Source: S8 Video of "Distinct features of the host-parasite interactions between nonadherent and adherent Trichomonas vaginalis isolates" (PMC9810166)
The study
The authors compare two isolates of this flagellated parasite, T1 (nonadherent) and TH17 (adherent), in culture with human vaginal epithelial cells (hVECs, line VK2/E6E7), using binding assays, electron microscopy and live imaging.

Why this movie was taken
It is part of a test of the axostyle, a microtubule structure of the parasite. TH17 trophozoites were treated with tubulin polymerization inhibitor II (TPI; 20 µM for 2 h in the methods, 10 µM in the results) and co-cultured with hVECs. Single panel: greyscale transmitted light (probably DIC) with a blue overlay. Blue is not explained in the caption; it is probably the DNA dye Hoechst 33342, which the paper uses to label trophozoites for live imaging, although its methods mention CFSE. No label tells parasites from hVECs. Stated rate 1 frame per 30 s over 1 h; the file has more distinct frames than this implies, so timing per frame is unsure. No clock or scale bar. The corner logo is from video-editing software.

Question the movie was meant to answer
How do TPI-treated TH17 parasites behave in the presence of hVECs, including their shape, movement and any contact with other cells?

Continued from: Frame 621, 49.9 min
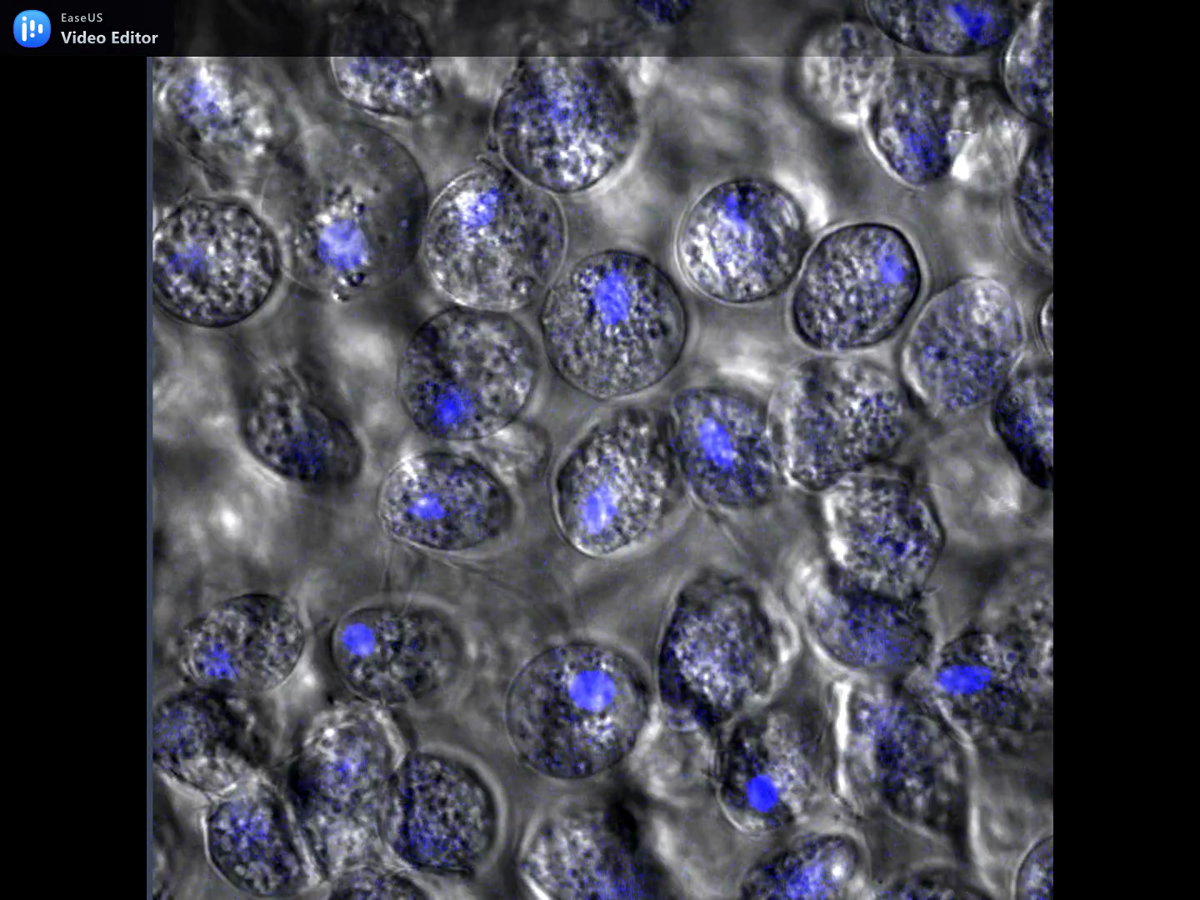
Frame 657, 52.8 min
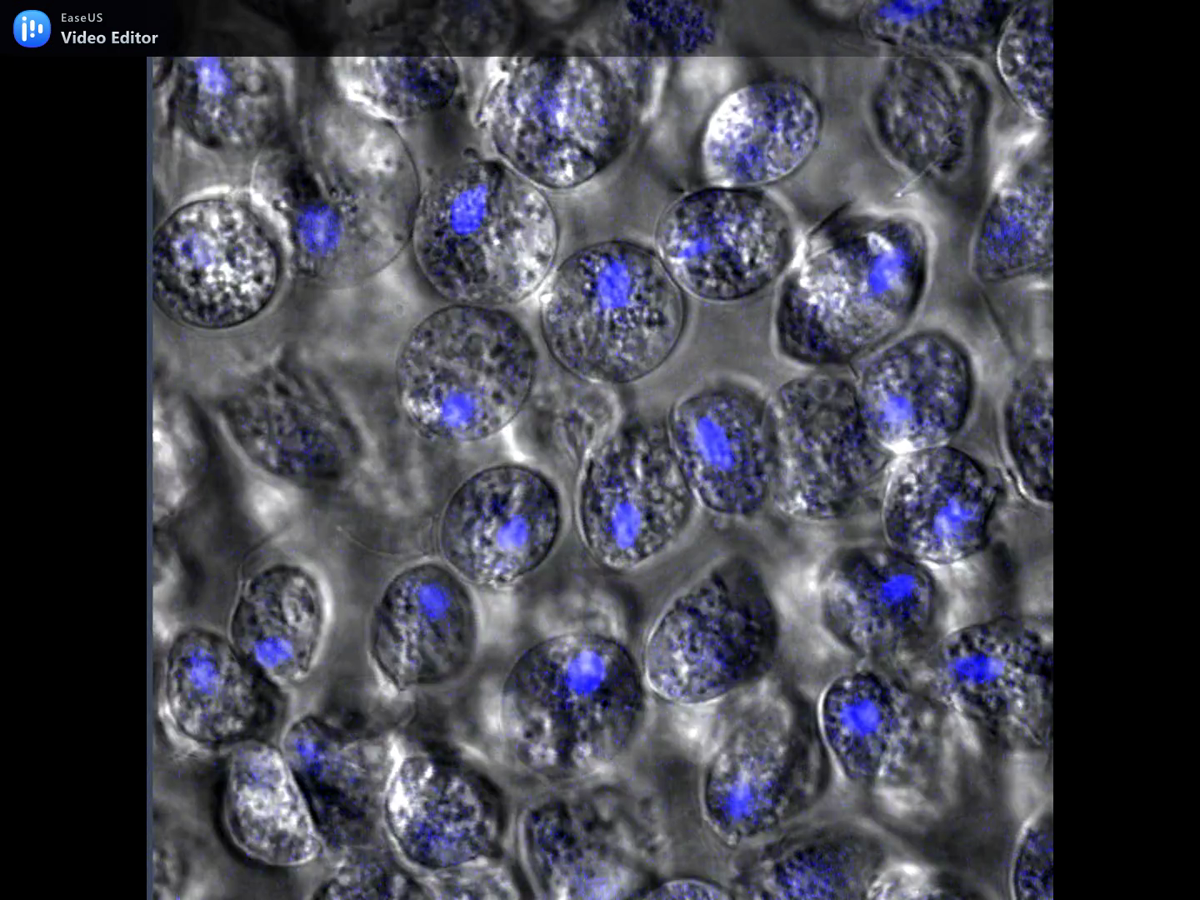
The trophozoites keep a front-rear axis under TPI and still turn on it. The ovoid parasite at upper right, probably the earlier lemon-shaped cell, lengthens from 50.8 min and by 51.8 min is narrow at both ends, its nucleus near the outer pole and tapering into the body; by 52.8 min it is broader and angular. Tilting could show this much, though residual microtubules or reshaping may contribute. No rear axostyle tip is convincing: a thin straight process on the parasite above at 52.8 min lacks a visible nucleus for orientation and may be a flagellum.

Contacts again form and break. A visitor meets the ovoid cell at 51.8 min and has left by 52.8 min. The parasite below it loses its nucleus from focus around 50.3–50.8 min and regains it by 51.0 min, probably by rolling, then settles against a paler neighbour. The small left member of the former trio turns so that its nucleus moves from its left pole at 49.9 min to the top by 51.5 min, where it stays, with the body narrowing below toward filaments that may belong to it or to the cell beneath. Its left neighbour keeps its nucleus on its lower side, and the large round cell's nucleus barely shifts, so rotation remains individual. No cell clearly flattens.

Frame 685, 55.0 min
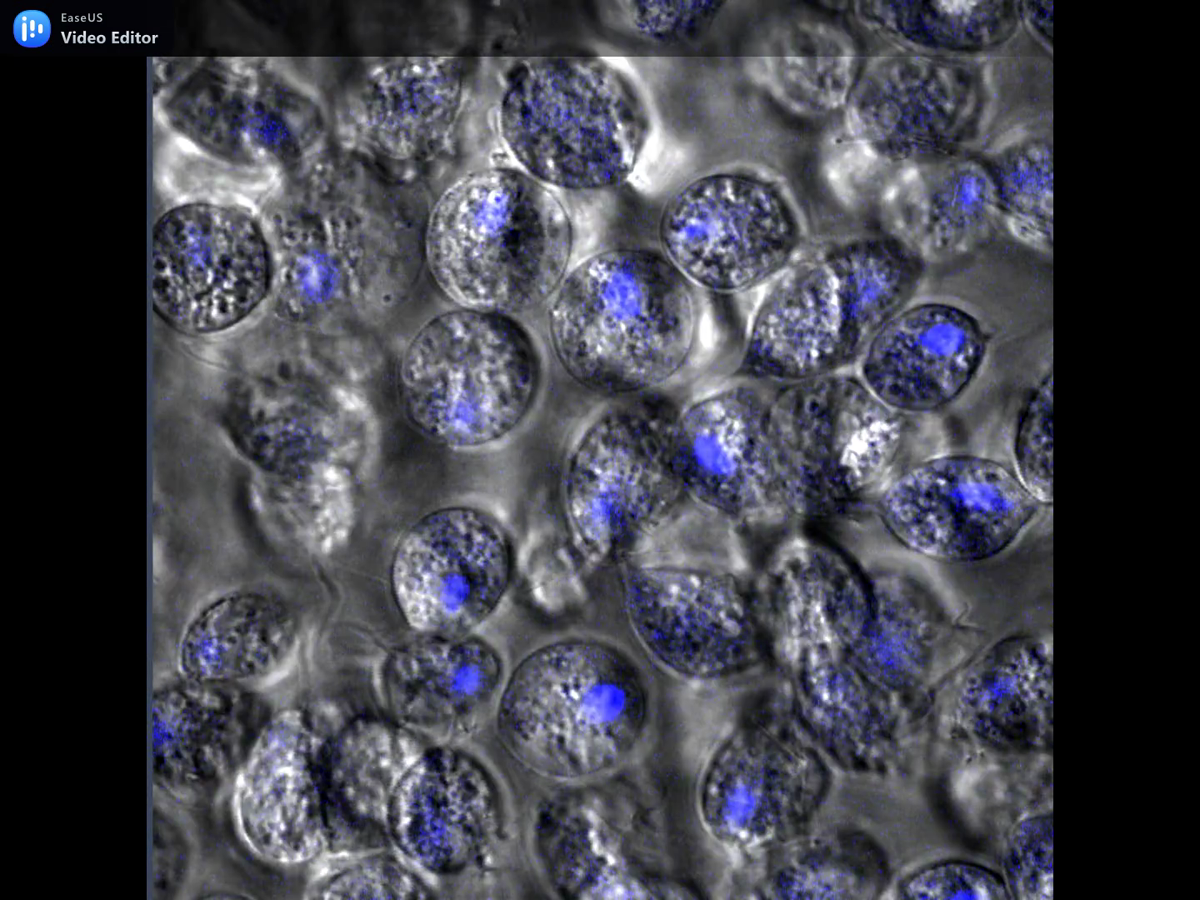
The parasites again split into stationary round cells and mobile, polarised ones. The three large round cells at upper centre keep their places and their nuclei hardly shift, so they neither roll nor spread over these two minutes; changes in their internal shading probably come from cells passing out of focus.

The parasite just left of the former trio's small left member shows polarity best. Its nucleus swings from the lower pole to the left, and at 53.9 min the body is lemon-shaped, with a filament beside the nuclear end and a fine point at the opposite one, where an axostyle tip would lie. By 54.0 min the cell is ovoid, so tilting or a transient taper is possible and the tip remains unproven. The small left member itself keeps its nucleus near the top until 54.9 min, then turns it to the right.

The former trio's large round cell now rotates slightly, its nucleus moving from top to right around 54.3 min. A neighbour rests against it at 53.5 min and then separates, while another comes beside it by 55.0 min. At right, an elongated parasite disappears from focus by 54.3 min and a lemon-shaped one occupies its place by 55.0 min, probably exchange by swimming. No cell clearly flattens.

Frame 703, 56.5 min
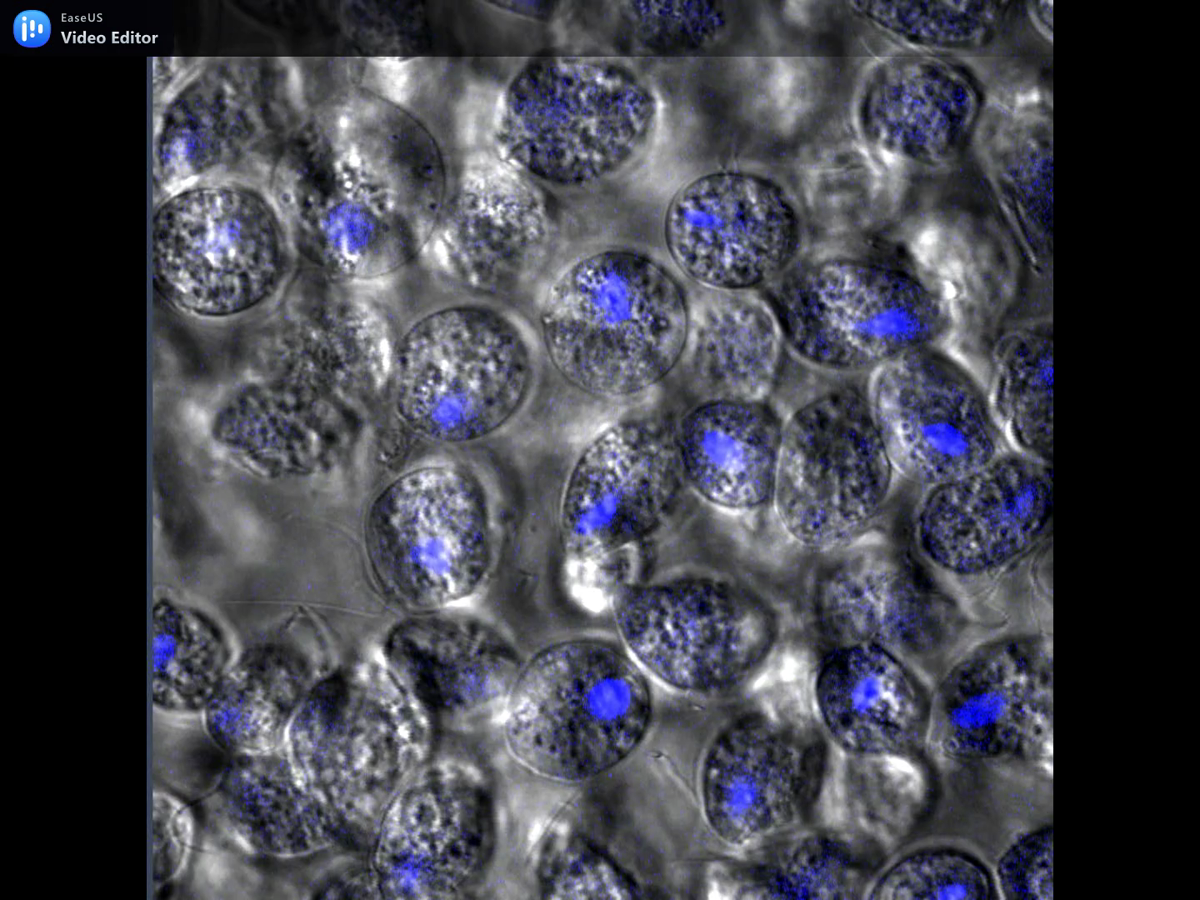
The TPI-treated parasites can turn, reposition and join a new group within about a minute. The ovoid parasite at upper right swings its nucleus from the upper right to the lower right from 55.3 to 56.0 min as it moves down beside the lemon-shaped cell, and by 56.5 min it looks longer and abuts it. Flagellar turning explains the swing; the longer outline could be tilt or real stretching. Its neighbour above keeps an inward-tapering nucleus from 55.3 min onward, so that shape can persist without obvious turning.

Of the three upper-centre cells, the one beside the large pale cell now loses its nuclear signal and sharp edge by 56.0 min, as the pale cell shifts toward it. Rolling or displacement out of focus is likelier than lysis. The other two keep place and nuclear orientation.

A round parasite below appears to move up against one of these cells at 56.0–56.2 min, then separates, while the former trio's large cell barely turns. The former trio's small left member shows a blunt point opposite its nucleus from 55.2 to 56.0 min, but fine filaments lie beside the point, so its front and rear cannot be told apart. No cell clearly flattens. A thin, straight process at far upper right could be a flagellum or an axostyle tip.

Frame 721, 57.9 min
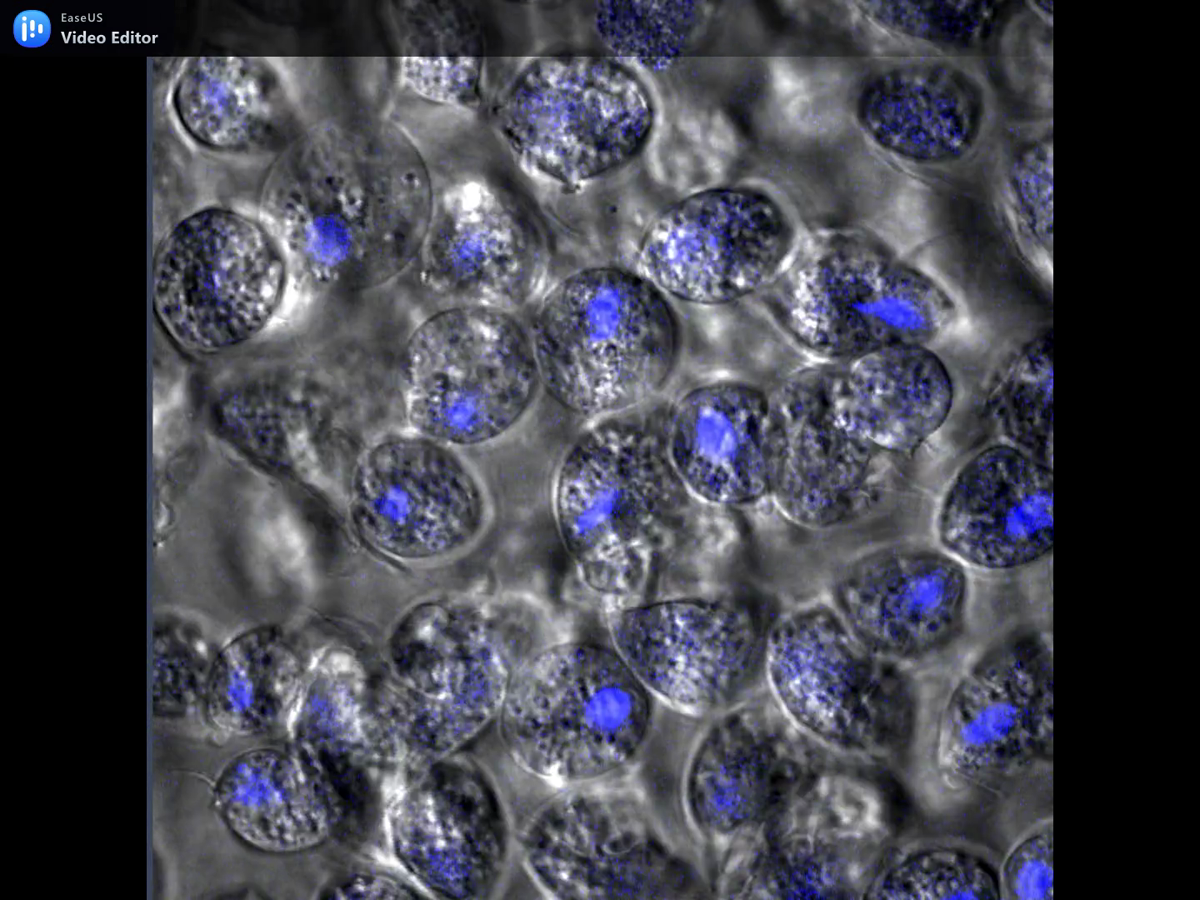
The TPI-treated trophozoites still turn and reposition within tens of seconds, so their contacts keep changing. At right, one of two neighbouring parasites appears at 57.2 min with a compact nucleus at its lower pole, which swings to the upper right by 57.7 min. The other closes on the drop-shaped cell to its left as its nucleus blurs and disappears. Flagellar rotation explains both best, though these close neighbours could have exchanged places.

Above them, a visitor rises into focus beside the lemon-shaped cell, shows a nucleus at 57.2 min, then fades, while the lemon-shaped cell keeps its inward-tapering nucleus.

Beside the large pale cell, a parasite with nuclear signal is again visible at 57.9 min, supporting loss of focus over lysis if it is the same cell. A small granular body stays at the nucleus-bearing pole of the tapered central parasite; it could be a bleb, fragment or overlapping cell. The uppermost large cell shows a short point at 57.9 min, but its dim nucleus leaves that point's polarity, and any axostyle, unproven. No cell clearly flattens.

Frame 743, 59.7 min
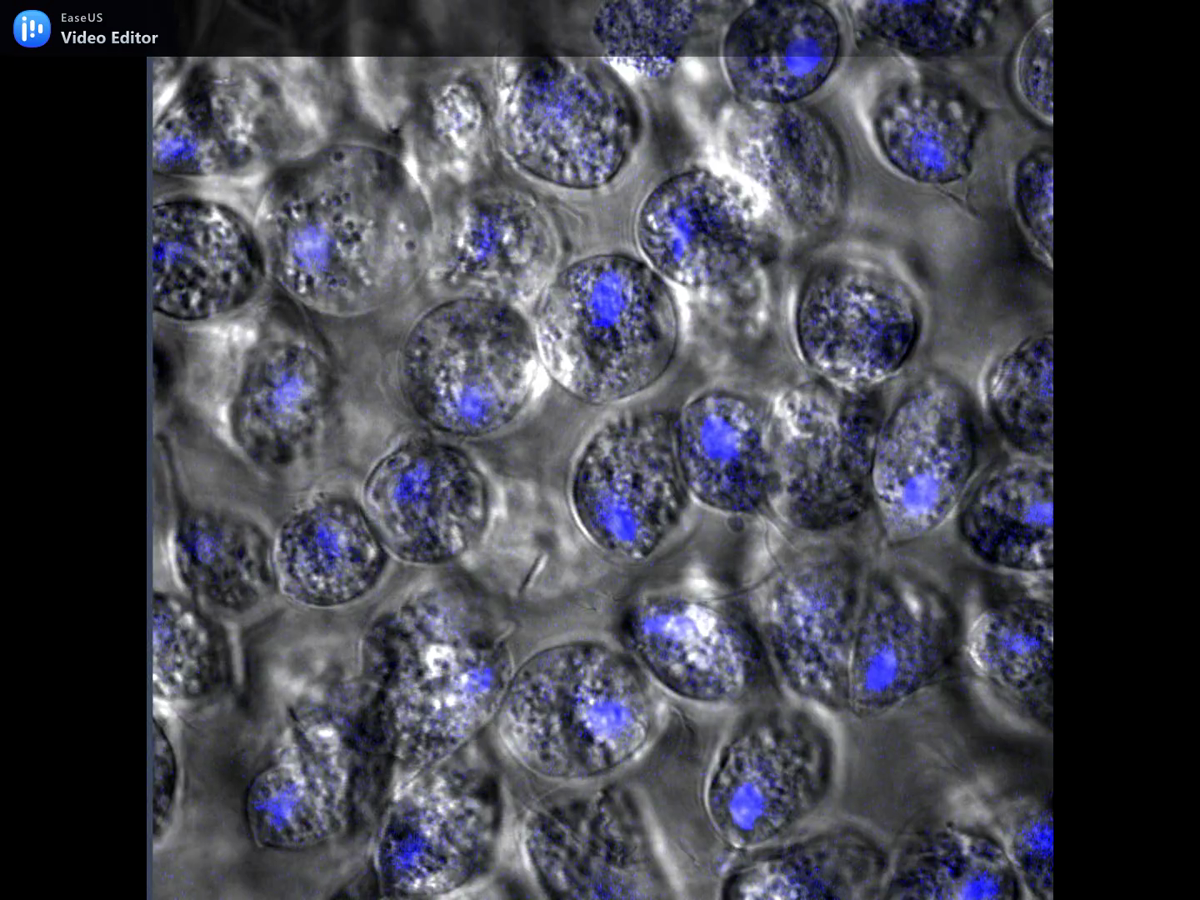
The trophozoites build a broader contact at lower right, beside the drop-shaped parasite. Two neighbours meet at a small contact by 58.5 min, swing alongside each other by 59.1 min, and share a long, nearly straight border at 59.7 min. Adhesion could have broadened this contact, but packing or partial overlap could look similar, and it has lasted under a minute. Two newcomers also line up with a resident round parasite on the left by 58.8 min.

The drop-shaped parasite becomes ovoid, and its nucleus appears at the formerly pointed pole with a filament nearby, so that point was probably anterior rather than an axostyle tip. The lemon-shaped cell keeps its streaked nucleus until 59.1 min, then a round profile occupies its place, through end-on turning or exchange.

The granular body beside the central parasite shifts and leaves by 58.8 min, favouring a passing cell or fragment over a bleb. After the hour, motility clearly persists under TPI, but no cell clearly flattens; axostyle loss remains unproven.

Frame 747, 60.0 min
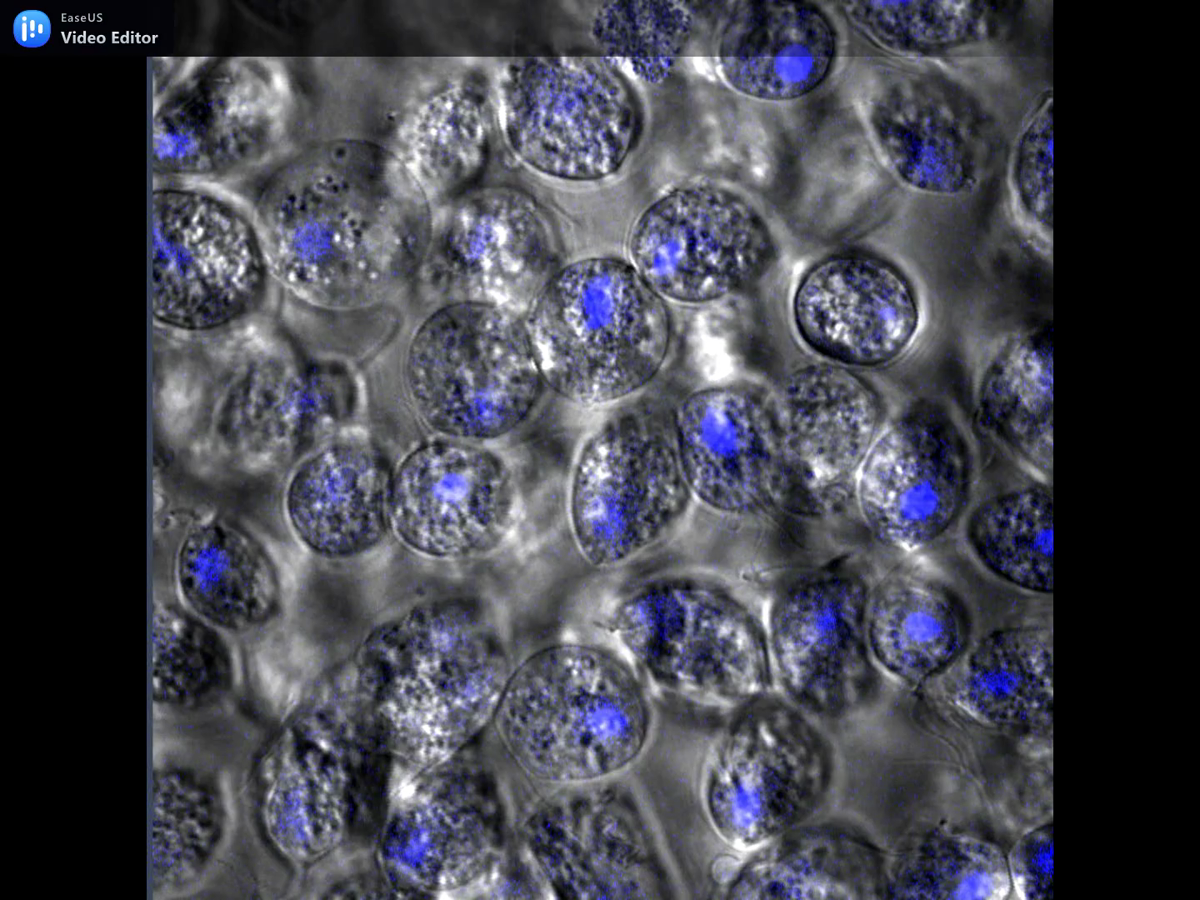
The TPI-treated trophozoites undo the broad contact at lower right almost as soon as it forms. The straight border seen at 59.7 min has opened into a gap by 59.8 min, and by 60.0 min the right member looks small and round, its nucleus more central, with long wavy flagella near its lower end, though these could belong to the next cell. This favours packing or overlap over the adhesive broadening I suggested. Flagellar turning probably separated them.

The row on the left also breaks: its middle parasite moves up with its right-hand partner, leaving the left one behind. Below the large pale cell, a thin curved outline and a hooked edge beside a blurred cell appear only at 60.0 min; a flagellum, membrane fold or protrusion could each explain them.

The movie thus ends with motile, mostly rounded or tapered parasites making reversible contacts. No cell clearly flattens, and the state of the axostyle remains unproven.

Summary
*T. vaginalis* swims and turns with its flagella. Its axostyle, a microtubule rod, supports the long axis, while amoeboid spreading depends largely on actin in other work (PMC10434240). Here the TPI-treated trophozoites stay motile for the whole movie (nominally an hour; its roughly 300 distinct frames would span 2.5 h at the stated rate). At 0.0 min most cells are round or ovoid, and fine filaments mark several as parasites. By 6.8 min nuclei swing around cells that barely move, so cells rotate individually, probably by flagellar beating. Contacts form and dissolve: a multicell chain grows to 20.3 min and comes apart by 21.7–24.1 min, the former trio breaks up around 48–49 min, and a broad border at 59.7 min opens by 59.8 min. Crowding increases steadily: in-focus nuclei rise from about 15 to 22, probably through settling and swimming in. A few large round cells keep their places while smaller, tapered ones come and go. Tapered profiles return after cells look round, so much apparent reshaping is probably tilting. No cell clearly flattens.

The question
The movie answers this partly. Under TPI, motile parasites are mostly round, ovoid or tapered, and some keep a front-rear axis (30.2, 42.6, 51.8 and 53.9 min). They turn and change neighbours (6.8, 24.1, 46.2–47.1 and 60.0 min). Most contacts are brief, though some last many minutes; weak adhesion, crowding and shared settling cannot be separated. No amoeboid spreading is evident, whereas about 60% of untreated TH17 were amoeboid on glass in other work (PMC10434240). In the study's untreated TH17 movies, rear stalks are obvious and one moors a parasite to a host cell for two minutes; nothing comparable is clear here. That fits a weakened axostyle, but magnification, density and focus differ, and there is no matched control. Nor is axostyle loss shown: candidate tips opposite the nucleus (18.8–19.8, 23.3 and 53.9 min) suggest some may persist. Contact with hVECs is unresolved: no label identifies them, and no spread epithelial cell is recognisable in focus.

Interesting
1. Several parasites have a nucleus drawn into a taper, sometimes pointing away from visible filaments (16.1, 20.3, 47.1, 52.8 min). Some nuclei in the untreated TH17 movies also look bar-shaped, so a TPI effect is not needed. Axostyle microtubules might align or stretch the nucleus; early division is also possible. I am fairly sure of the shape, unsure of the cause. Three-dimensional imaging with tubulin and DNA labels, with and without TPI, would test this.

2. Two large round cells at upper centre keep not only their places but their nuclear orientation from 7.7 min to near the end, amid rotating neighbours. They are probably settled or damaged parasites: their nuclei match the neighbours' in size, and in the study's T1 co-culture the spread hVECs show no nuclear signal. Persistence is clear, identity less so. Separate parasite and hVEC labels plus a viability dye would decide.

3. The large pale cell's granules gather beside its nucleus, keep a crescent for minutes and shift with it (12.2, 16.1, 24.1 min). Whole-cell rolling is likeliest. Its nucleus is parasite-sized, favouring a swollen parasite, yet a rounded hVEC-like cell in the T1 co-culture has a similar granule patch, without nuclear signal. My confidence is moderate to low. Fast z-stacks with membrane and viability dyes, plus changes in osmolarity, would separate these.

